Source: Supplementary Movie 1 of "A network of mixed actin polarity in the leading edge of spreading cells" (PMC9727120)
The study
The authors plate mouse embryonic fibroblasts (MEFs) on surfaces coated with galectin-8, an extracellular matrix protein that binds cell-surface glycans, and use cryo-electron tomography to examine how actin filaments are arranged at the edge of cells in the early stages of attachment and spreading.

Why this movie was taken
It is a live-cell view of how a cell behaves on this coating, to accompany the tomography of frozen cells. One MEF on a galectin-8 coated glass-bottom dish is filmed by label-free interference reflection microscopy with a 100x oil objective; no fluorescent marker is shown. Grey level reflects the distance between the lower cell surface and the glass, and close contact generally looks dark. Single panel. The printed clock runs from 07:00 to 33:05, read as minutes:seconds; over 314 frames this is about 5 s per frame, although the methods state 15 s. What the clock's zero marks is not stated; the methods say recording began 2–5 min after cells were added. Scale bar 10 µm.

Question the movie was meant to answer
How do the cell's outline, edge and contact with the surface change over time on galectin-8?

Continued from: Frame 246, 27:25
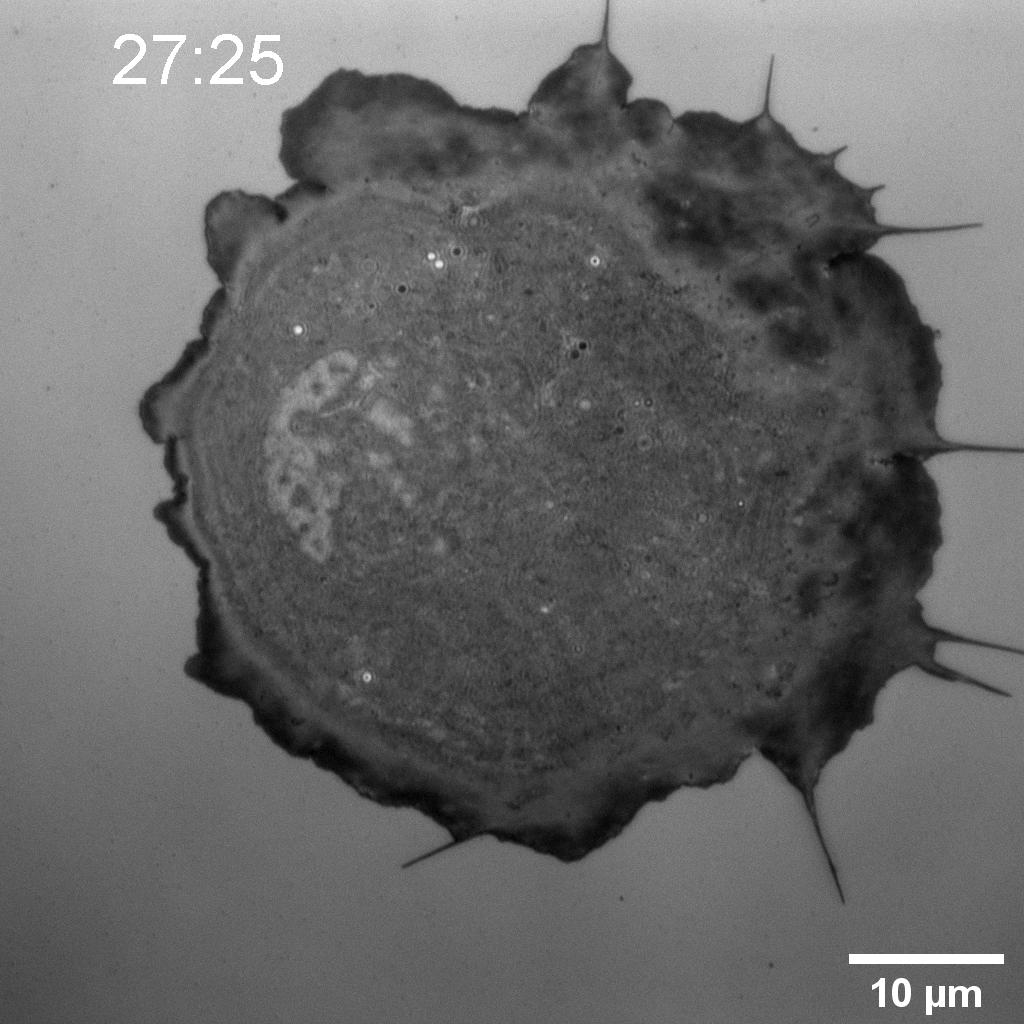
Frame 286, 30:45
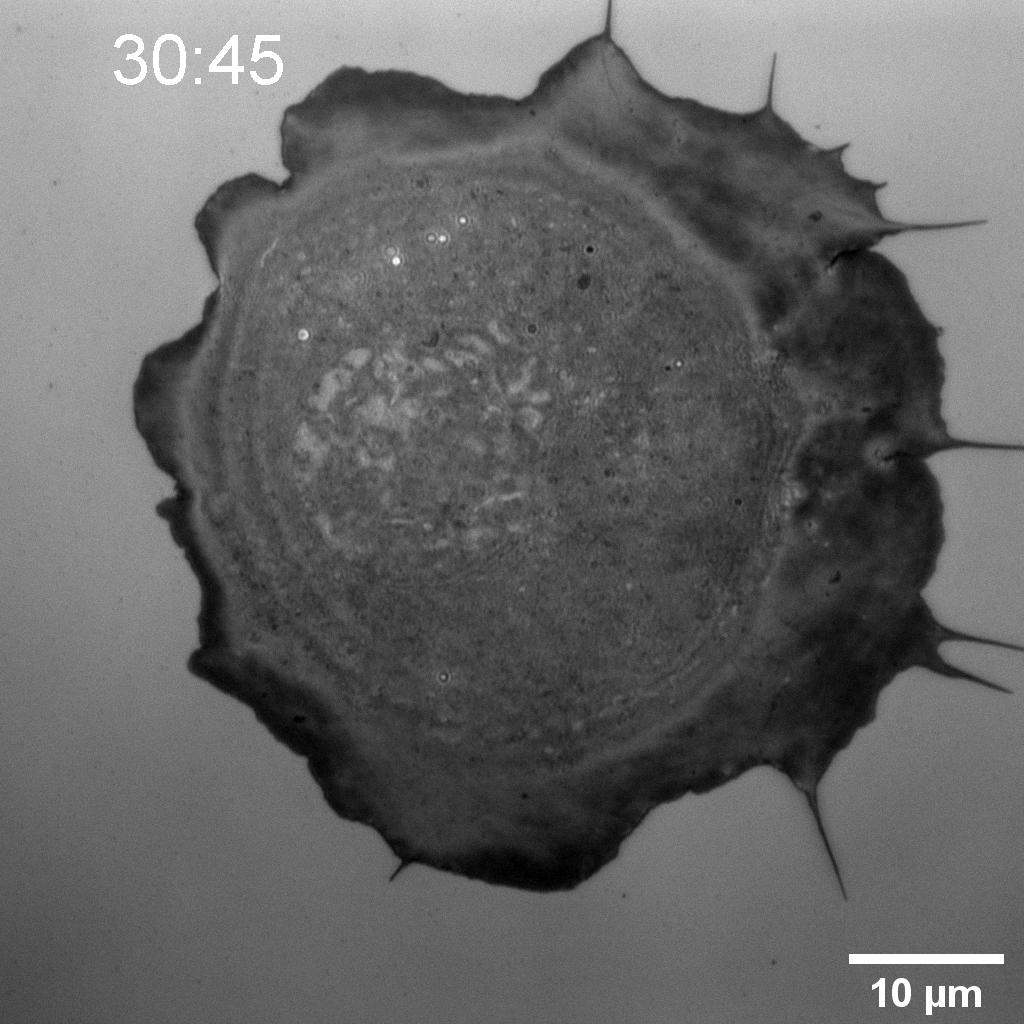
The fibroblast's net spreading is slowing, with growth shifting to margins that lagged and little gain at the leading ones. Mean diameter rises only to about 53 µm. The slow lower margin advances 2–3 µm, mostly by 29:30, and engulfs most of its filopodium from the base. Beside the notch, the rim that had thinned to about 1 µm refills into a smooth lobe roughly 3 µm wide, so that stall was reversible and Arp2/3-driven growth has probably resumed there.

The upper and fast flanks gain little at their tips but are remodelling inside, in opposite directions. On the upper flank, membrane fills clefts near the top spike to form a taut triangular web, and the cell-body border moves outward 1–2 µm as a smoother arc. On the fast flank, the border and its fringes instead draw inward by about 2–3 µm, mainly after 29:00, and close contact spreads back into the space. Across the cell, very dark contact grows by roughly a third between 28:20 and 31:00, including the new lower margin. Part of the lamellipodium is therefore re-seating onto galectin-8, or thinning as cytoplasm leaves it, although actin is not visible.

On the notch flank the fringes also begin to move inward and spread apart from about 29:15, as expected if the cell surface there is flattening. Most long filopodia keep fixed tips, consistent with anchorage. The pale central crescent disperses into scattered patches, probably as membrane height changes.

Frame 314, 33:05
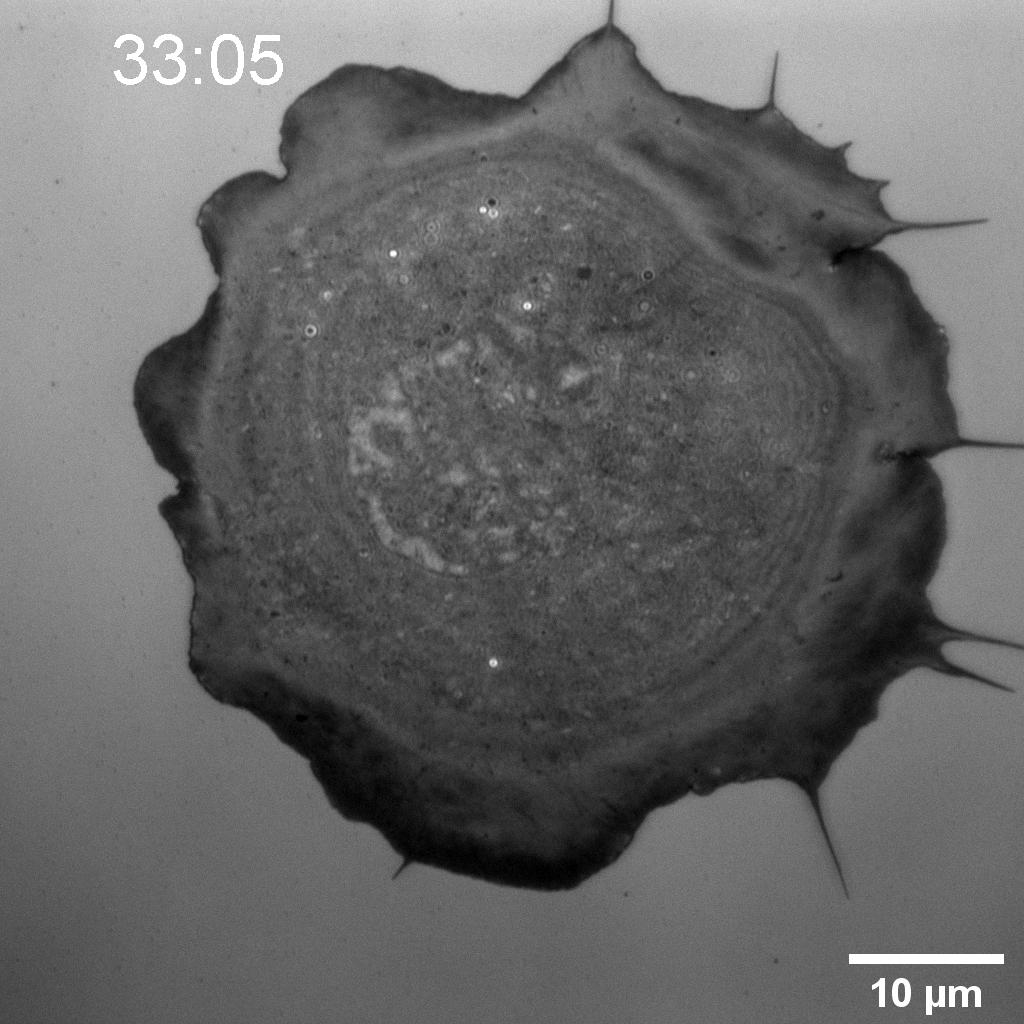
The fibroblast's outer margin has almost stopped, at under 0.1 µm/min on average, while its cell body shifts within the footprint toward the fast flank. Mean diameter stays near 53 µm: the fast flank gains at most about 1 µm beside its long spike, and the notch between its anchoring spikes fills by about half a micrometre as the old concavity straightens. Long filopodia keep their tip positions, consistent with adhesion to galectin-8.

On the fast flank, the border reverses its earlier inward movement. Mottled close contacts pale into a smoother sheet by about 31:55, and the body border then bulges outward, advancing about 4 µm by 33:05 and narrowing the rim from roughly 9 to 5–6 µm. Its fringes move with it, so cytoplasm is probably flowing in and thickening this region, perhaps driven by pressure or actomyosin contraction. Very dark contact across the cell falls by about a fifth. Beside the bulge, the border bends around shrinking dark contact patches, so body advance is locally uneven.

On the notch flank the opposite happens: fringes move toward the cell centre and spread apart, and the edge of the central pale patches withdraws by a few micrometres, so that side is probably flattening as cytoplasm leaves it. The pale patches regroup into a curved band. The outline remains broadly round without a single front or rear, but the cell's contents are no longer centred as before.

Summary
A fibroblast on galectin-8 grips through surface glycans while actin polymerization, probably Arp2/3-branched, pushes its lamellipodium outward. The actin and the lectin–glycan bonds are known from other work and are not visible here.

From 07:00 to 13:40 the cell spread almost isotropically at 0.9–1 µm/min, growing from about 25 to 37 µm across, behind a travelling rim of close contact. A smooth lobe began outrunning its neighbours at about 12:00. By 16:25–20:45 growth had become lobe by lobe, with filopodia concentrated on the fast flank and a lagging notch opposite, yet the footprint still gained some 90 µm²/min. Near 21:00 that rate fell by more than a third, as more filopodia landed, webs filled around their bases, and lobes merged into broader fronts.

After about 30:00 growth was close to nil. Some lagging margins had caught up, and the cell body shifted inside the footprint. At 33:05 the cell was about 53 µm across, a roughly 4.5-fold larger footprint, without a single front.

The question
The movie answers the question clearly for this cell's outline and edge, and partly for contact. The outline goes from a near-circle (07:00, 13:40) to separate lobes (20:45), then to a broad margin with webs slung between filopodia (27:25, 33:05). The edge advances steadily, then unevenly, then almost stops, and no sector retracts appreciably. Fibroblasts on fibronectin show periodic contractions in late spreading [PMC2581916]; none is evident here, although 5 s sampling could miss fast ones.

Contact begins as a continuous peripheral band. Its darkest part stops expanding at about 16:25 while the footprint keeps growing. It becomes mottled (20:45, 27:25), spreads again between about 28:20 and 31:00, then partly pales by 33:05, so contact is reversible. Interference also depends on cytoplasmic thickness, so paling is not proof of detachment. With one cell and no comparison surface, nothing here can be called specific to galectin-8.

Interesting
Filopodia seem to grow free of the glass, drop onto it and then anchor the margin. Several switched from bright to dark within 5–25 s, from the tip inward (12:10–12:20) or all at once (14:30, 19:10), and long spikes later kept fixed tips. In fibroblasts on fibronectin, dark interference along filopodia coincides with vinculin adhesions [PMC4167701]. At 19:10–19:15 a web between two spikes advanced 2.3 µm in 10 s, so some apparent edge growth is probably membrane touching down. I am fairly confident of landing and anchorage, less that filopodia guide growth. Laser-cutting single filopodia, or inhibiting formins, would test it.

The cell body moves separately from the edge. On the fast flank its fringed border drew inward by 2–3 µm up to about 30:55, then advanced about 4 µm by 33:05, while the edge gained at most 1 µm. On the notch flank the fringes withdrew and spread apart. Cytoplasm may be shifting toward the fast flank, perhaps an early step toward polarity. The movements are clear but their cause is unknown. The study's Lifeact movie of another cell shows circumferential actin bundles at a similar inner border, which makes actomyosin a reasonable candidate. Imaging myosin II with and without blebbistatin, plus multi-wavelength interference to measure height, would help.

Central pale patches keep fragmenting and regrouping, into a crescent at 27:25 and a curved band at 33:05. They may be membrane lifted around the nucleus, but I hold this loosely. Nuclear and membrane labels with TIRF would test it.

